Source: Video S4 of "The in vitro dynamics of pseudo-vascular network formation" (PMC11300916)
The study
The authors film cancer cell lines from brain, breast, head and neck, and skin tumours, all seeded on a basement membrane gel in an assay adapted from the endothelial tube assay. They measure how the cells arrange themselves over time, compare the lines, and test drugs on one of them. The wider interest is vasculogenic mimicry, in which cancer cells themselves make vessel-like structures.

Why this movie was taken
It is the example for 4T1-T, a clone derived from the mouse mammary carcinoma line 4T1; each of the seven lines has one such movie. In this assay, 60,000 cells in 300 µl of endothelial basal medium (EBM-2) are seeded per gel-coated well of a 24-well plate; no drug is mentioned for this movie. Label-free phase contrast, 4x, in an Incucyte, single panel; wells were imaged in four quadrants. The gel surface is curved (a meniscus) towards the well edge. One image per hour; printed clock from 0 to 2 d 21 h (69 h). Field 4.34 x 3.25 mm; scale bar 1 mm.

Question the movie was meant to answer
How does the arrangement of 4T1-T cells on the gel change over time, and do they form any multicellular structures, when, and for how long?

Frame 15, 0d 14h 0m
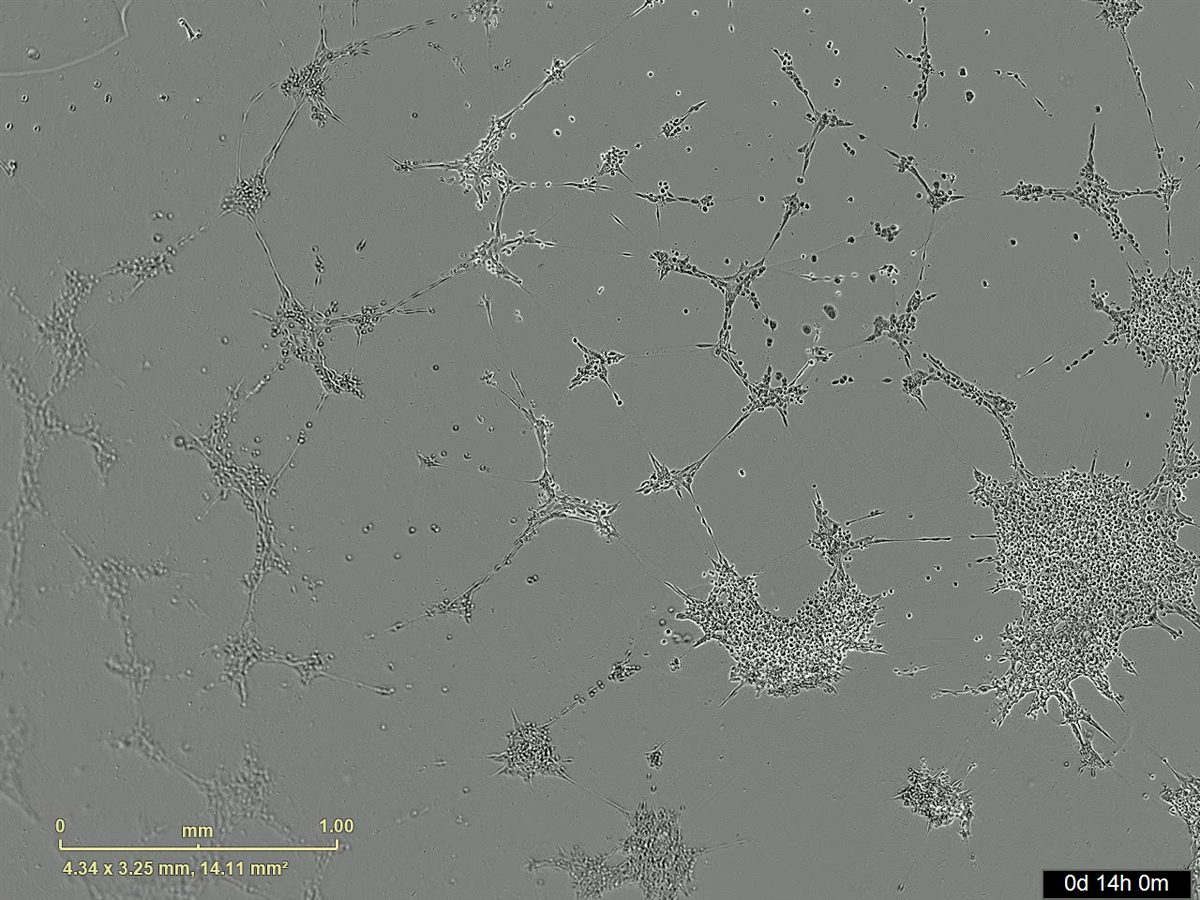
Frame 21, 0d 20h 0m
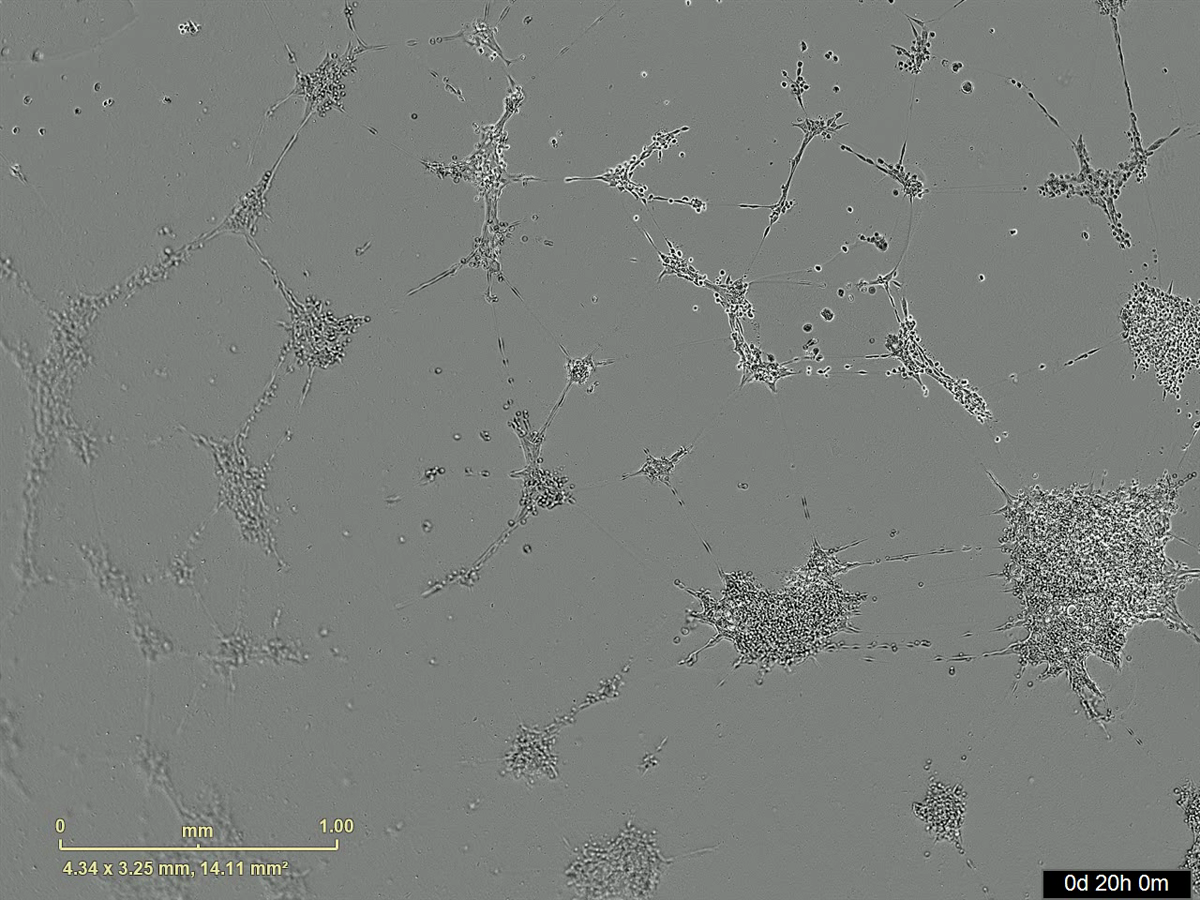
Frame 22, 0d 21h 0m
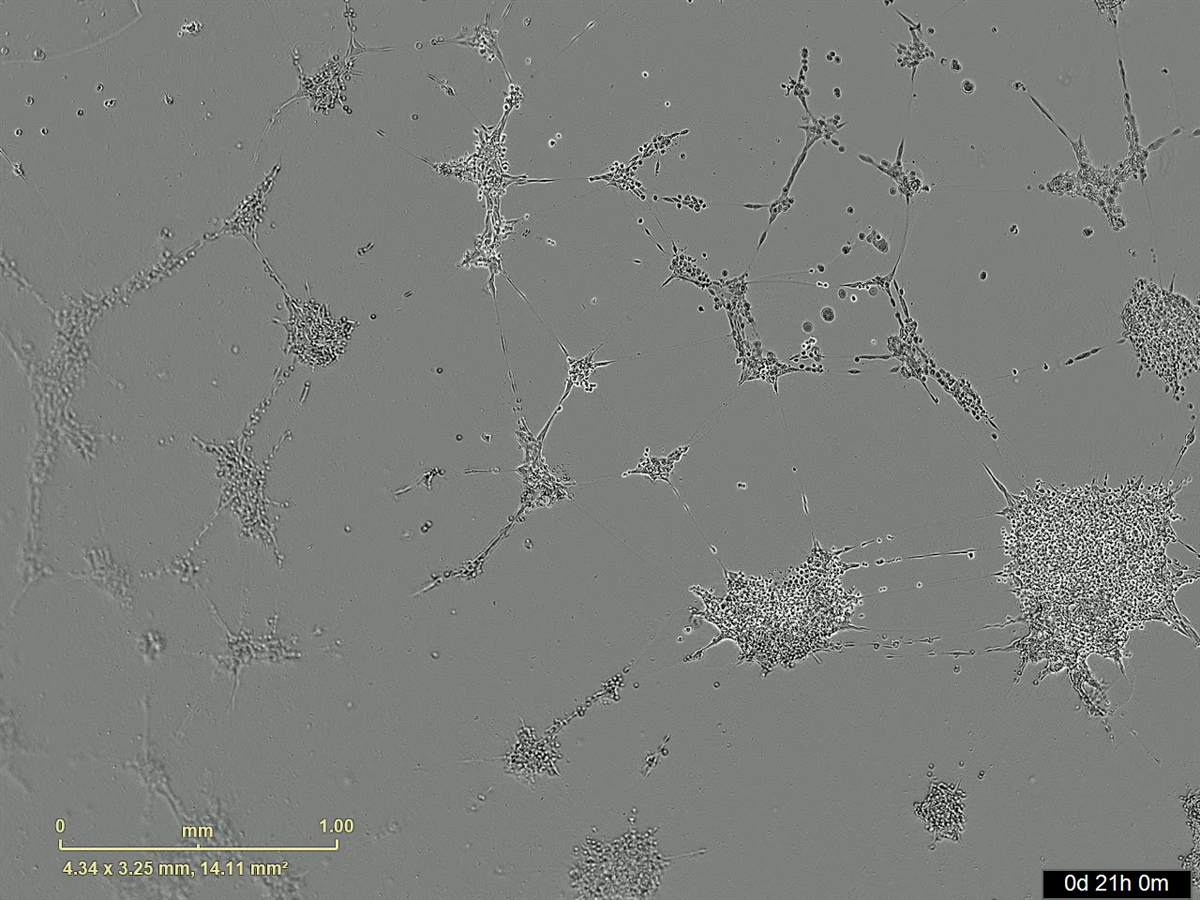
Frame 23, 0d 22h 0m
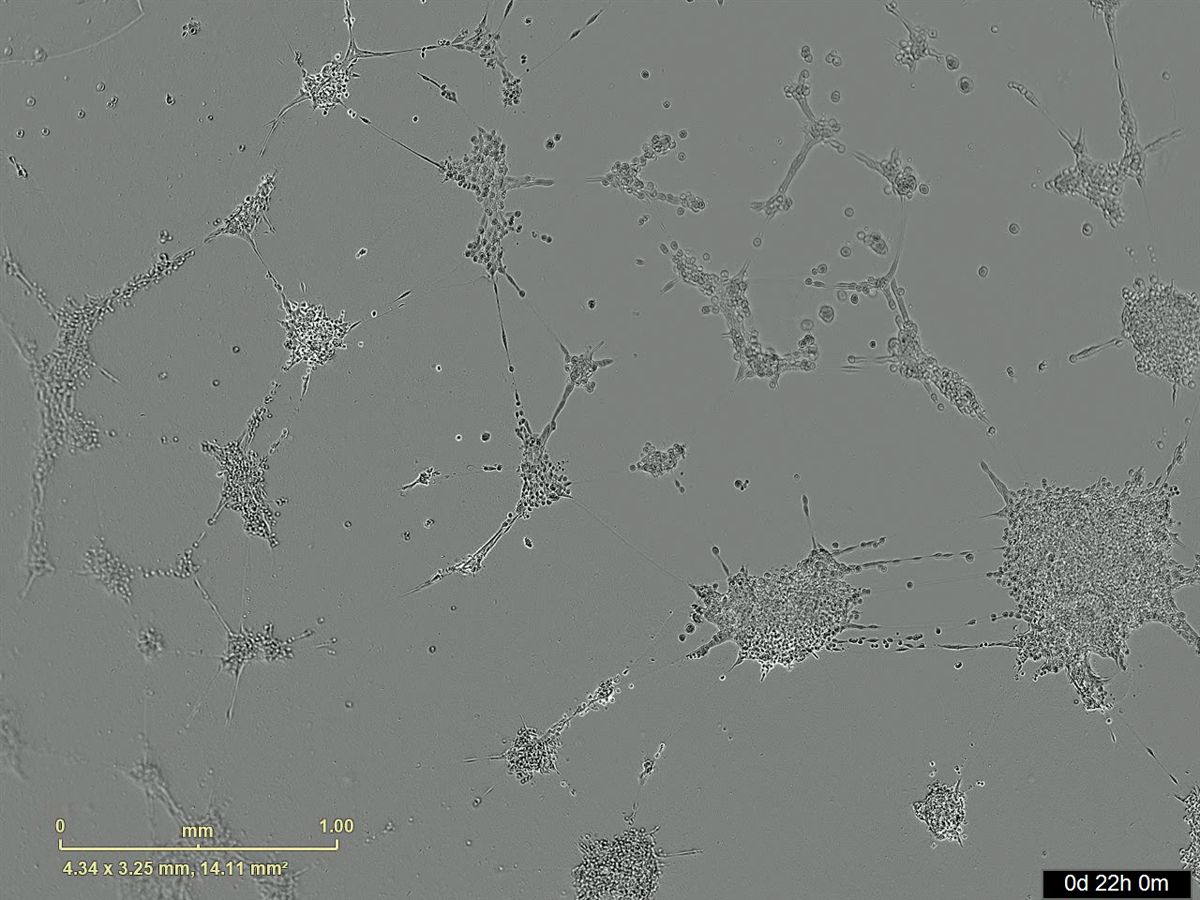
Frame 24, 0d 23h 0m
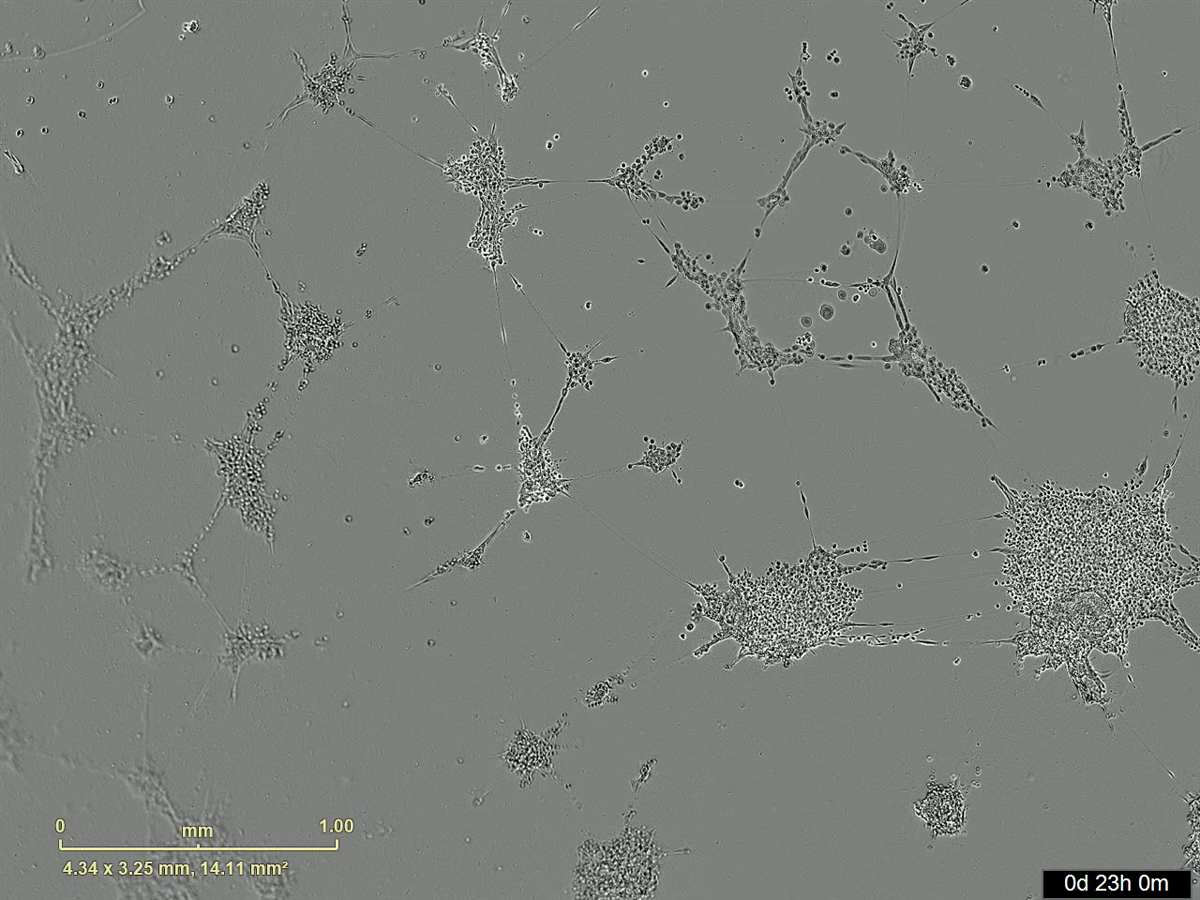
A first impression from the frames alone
Straight paths between clusters are refilled by cells and can outlast them. Seen: spindle cells occupy the same straight lines on separate occasions. One line from the band to the clump below carries cells at 37-39 h and stays faintly visible after they leave (about 41-43 h). A line between the large islands shows intermittently to the end. Inference: the gel or thin residues keep a path after the load-bearing cord has gone, so a failed network could bias where later links form. Strained matrix, deposited matrix tracks and very thin cell processes all remain possible. Changing focus can hide or reveal lines.

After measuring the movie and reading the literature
One thin thread outlasts the cells it carried
As a network of mouse breast cancer cells on a gel pulls apart into clumps, a thin straight thread between two of the clumps stays visible for many hours after its cells have left, and other threads nearby move sideways, carry cells at some times, and in two cases curl up, but whether old threads guide where new links form remains unproven.

The main claim, that old paths are refilled and could guide later links, did not gain support. I counted all 76 neighbouring clump pairs in the main movie: none went from filled to empty to filled, one went from empty to filled to empty, nine only emptied and 64 were always empty. The count missed a link that is plain by eye, so it does not refute the claim either. A matrix and membrane label, removal of cells by detergent and cutting of bare threads would be needed, and cannot be done on this film.

What is well seen is narrower. As 4T1-T cells on a soft basement membrane gel draw together into clumps, one thin line between the large right-hand mass and a clump below outlasts its cells. Spindle cells cover 47% of the measured length at 37 h and none by 41 h. In every frame tested from 42 to 60 the bare line was darker than all 100 random places searched in the same way; at frame 64 it was lost. A fixed-position measurement lost it earlier. A faint line may have been there before the cells, but could be another thread.

In one gap, between the two large islands, bare lines were present at 13-21 h, and along the tracked line cells appeared mainly at frames 23-41 and then mostly left. Cells were six to seven times denser on the line than beside it. However, several threads converge at frames 21-28, so reuse of a single thread is not proved.

The tracked line moves about 140 um sideways, and two threads end in curled free ends, between frames 24-25 and 40-41. This argues against fixed tracks in the gel, at least for those threads, and suggests anchored, tensioned strings. Tension is inferred. Their material is unknown: gathered gel is slightly favoured, since endothelial traction on Matrigel leaves dense matrix after lysis (PMC6327038), but very long cell processes remain a serious rival.

Bare threads appear by eye in two of four other movies, 4T1 and B16-F10, not in MOC2; MDA-MB-231 could not test it. Refilling was not measured there.

The paper's 4T1-T data that I viewed stop near 15 h, and its text and supplement describe transient networks and later aggregation, not these threads. What is left as new is a small, timed example in a collapsing tumour-cell network.

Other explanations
1. Very long cell processes or retraction fibres (about 35%). For: spindle cells taper into the line; curling fits equally. Against: about 290 um bare for about 18 h is long for one process. Not excluded.
2. Fixed grooves or strain lines in the gel (about 8%). Against: sideways movement and 2 curled ends. L1 itself shifts only a few px, so for L1 this is less well excluded.
3. Debris or optical artefact (under 3%). Against: darker than all 100 matched random places at frames 42-60, joined to clumps, carries cells. Focus explains some fading and return.
4. Refilling is nearest-neighbour geometry or cells carried on several adjacent threads (open, about as likely as reuse of one thread). For: convergence of threads at frames 21-28 and almost no refilling in 76 corridors.

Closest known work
Nearest opened: PMC6327038 (keyword passages). Endothelial cells on Matrigel gather matrix beneath the network and it stays after lysis. Same: assay type and matrix structure outlasting cells. Left as new: a label-free example in a collapsing tumour-cell network, with a single bare thread timed for about 18 h and 2 curled threads.
PMC6834294 (keyword passages): contractile cells, carcinoma included, tear and remodel the cell-Matrigel composite into a network. Differs: passages read concern formation, not residual threads.
PMC3972096 (abstract opening only, a check, not opened): breast cells and collagen fibre arrangement.
From memory, untested: matrix tracts under endothelial cells and collagen lines between mammary acini; not returned by searches.

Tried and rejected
All-pairs corridor count: 0 of 76 filled-empty-filled and 1 of 76 empty-filled-empty, and it missed known line L1, so neither support nor refutation (failed first run). Fixed-end tracking of L1: lost by about frames 56-60, recovered to frame 60 by a search matched in the null. Using frames 9-15 as an earlier bridge on L1: rejected, since the masses cross the track. Following T2 as one thread through frames 21-28: not possible, several threads converge. A random-pair test of new links was not achieved. Literature search for tumour-cell threads in vasculogenic mimicry gave nothing closer.

